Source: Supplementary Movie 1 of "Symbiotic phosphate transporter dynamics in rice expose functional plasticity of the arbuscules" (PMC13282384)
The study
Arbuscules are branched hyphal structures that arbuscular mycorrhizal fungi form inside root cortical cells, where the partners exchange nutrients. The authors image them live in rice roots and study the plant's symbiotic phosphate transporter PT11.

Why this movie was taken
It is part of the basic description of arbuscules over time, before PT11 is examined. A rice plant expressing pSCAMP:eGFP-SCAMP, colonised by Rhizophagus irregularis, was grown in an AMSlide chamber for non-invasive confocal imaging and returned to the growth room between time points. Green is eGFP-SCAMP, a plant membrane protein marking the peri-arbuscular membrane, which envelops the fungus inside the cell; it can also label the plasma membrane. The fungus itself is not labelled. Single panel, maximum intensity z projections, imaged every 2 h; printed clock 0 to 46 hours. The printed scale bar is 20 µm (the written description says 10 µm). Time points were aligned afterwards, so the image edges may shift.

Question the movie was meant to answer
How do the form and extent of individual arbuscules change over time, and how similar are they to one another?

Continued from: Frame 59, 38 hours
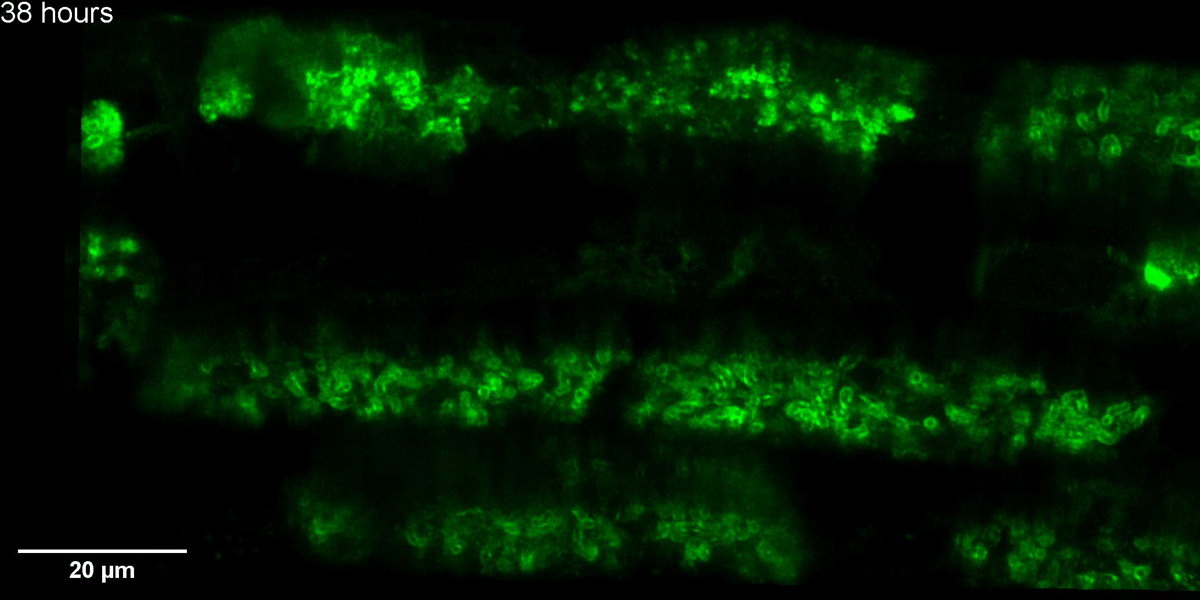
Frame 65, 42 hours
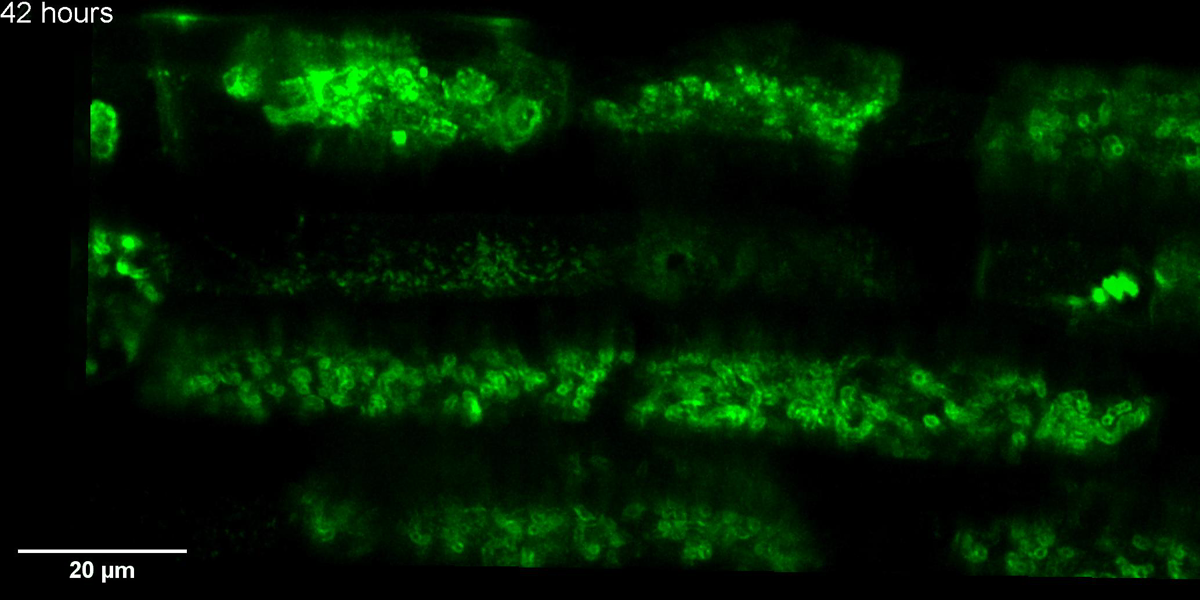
The middle cell, now almost cleared of its arbuscule, still holds abundant host endomembranes. Its trunk-like trace fades into haze, while eGFP-SCAMP puncta return along the vacated space by 40 hours and become a crowded field by 42, denser than at 36. In other plant cells, SCAMP marks plasma membrane, trans-Golgi network and early endosomes, so these are probably endosomal or secretory compartments in peripheral cytoplasm. They could serve membrane recycling or new membrane supply, though the imaging plane may also now catch more cortex. A hazy area nearby surrounds a dark centre about 2–3 µm across, which has stayed in place since the rounded structure there at 0 hours; it could be part of the nucleus or a hypha in cross-section.

Collapse continues in the upper row. One arbuscule merges into dense membrane with blunt lobes. A thick ring becomes clear close to where the ring-like structure stood before the branches filled in, so it is probably the same trunk or nucleus exposed again. The neighbouring arbuscule narrows to a granular band. In the second collapsing middle-row arbuscule, the remaining mass dims and a compact bright cluster shows several micrometres away at 42 hours, either displaced remnant or newly in focus. The lower rows keep hollow loops.

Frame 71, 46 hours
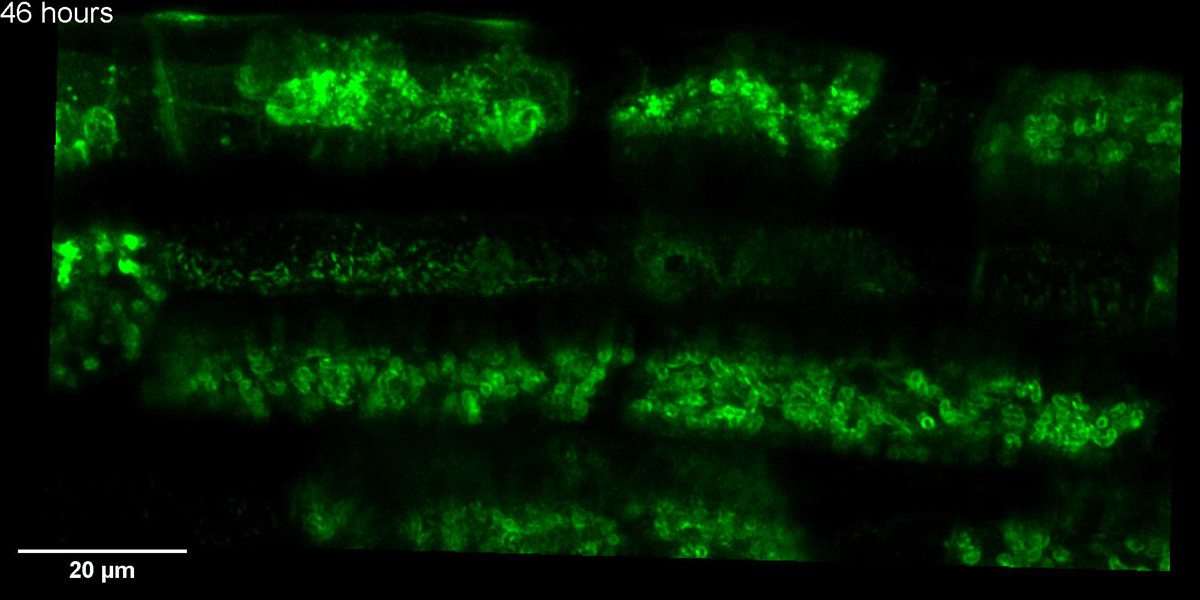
The emptied middle cell remains rich in host membrane: the eGFP-SCAMP puncta seen at 42 hours spread toward its near end by 44 and become short, curved, worm-like elements. These may be tubular endosomes or trans-Golgi compartments in peripheral cytoplasm, though organelle movement during scanning could also stretch puncta. The dark-centred hazy area persists in place.

At this row's near end, the young arbuscule is brighter and more filled than at 42 hours, with many rounded bodies, so it is still growing or coming into better focus. At the far end, the displaced bright cluster is gone by 44 hours. It was seen clearly at only one time point, so a remnant passing through the imaged volume is likelier than clearance within two hours. Fine puncta remain, and the original mass lingers faintly.

In the upper row, the detached knot fades into haze beside a dense mass, while the thick ring stays bright. The neighbouring arbuscule draws in about 2 µm at each end and packs into granules, indicating continued branch loss. The lower rows still hold hollow loops. Arbuscules thus appear to share a broad growth-to-collapse sequence without a common clock, although several never reach collapse within this recording.

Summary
Rice cortical cells enclose each fungal branch in new peri-arbuscular membrane. eGFP-SCAMP reports that envelope, so the fungus itself is inferred. Between 0 and 10 hours, coarse outlines give way to fine branches that nearly fill several cells, and the loops then coarsen, probably as branches swell. The middle cell, most advanced at the start, begins to lose its arbuscule around 12 hours. The arbuscule retreats about 14–15 µm from one end by 20 hours, its loops condense into granular membrane, and a trunk-like band outlasts them before almost everything fades by 34 hours. Its host cell probably survives, since strands reorganise at 16–24 hours and puncta fill the vacated space, intermittently in view from 32–36 hours and crowded by 42. A second middle-row arbuscule condenses from about 28–30 hours and three upper-row arbuscules from about 30–38 hours; the upper row is still compacting at 46 hours. Another middle-row arbuscule starts branching at about 20–22 hours and is still filling at 46. The lower rows keep hollow loops throughout. Known work links growth to nutrient exchange and collapse to host-driven degradation; neither process is measured here.

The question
Partly answered. Arbuscules share a broad sequence of coarse outlines, fine branching, coarser loops, and then, in some, condensation and loss of membrane (0, 10, 20, 34 and 46 hours). Their extent changes from a few structures to nearly full cells, then to compact remnants. Timing differs, and not only because starts are staggered: upper- and lower-row arbuscules both fill by about 10 hours, yet only upper ones clearly condense by 46 hours. Plateau length therefore varies too, in line with the study's other movies, whose listed collapse times range from 8 to 50 hours. No arbuscule is followed clearly from fungal entry to clearance, the sample is small, and projections, shifting edges and changes in depth limit measurements of size and lifespan.

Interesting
First, the middle arbuscule retreats from one end (12–20 hours) while its trunk-like band persists, suggesting that branches are lost in a local order. I am confident of the directional retreat, less so of the trunk's identity, although another movie of the study also shows a thick outlined hypha by the wall while branches condense. In *Medicago*, single arbuscules can hold functional and collapsing branches at once (PMC7145992). A fungal wall or viability label imaged with eGFP-SCAMP would test whether fungal death precedes membrane loss.

Second, the emptied cell forms strands by 16–20 hours, then puncta and worm-like elements by 42–46 hours. These could be endosomes or trans-Golgi compartments recycling membrane, or preparing the cell for recolonisation. Their presence is clear, and similar puncta appear in emptied cells in another movie of the study, but their function is speculative and imaging depth affects their number. Compartment markers, photoconvertible SCAMP and longer imaging would help.

Third, arbuscules of similar apparent age diverge in collapse time, pointing to cell-level control or differences in the supplying hyphae. I am moderately confident, since exact ages are unknown. Reporters for degradation genes and phosphate status, with traced hyphal connections, could separate these explanations.

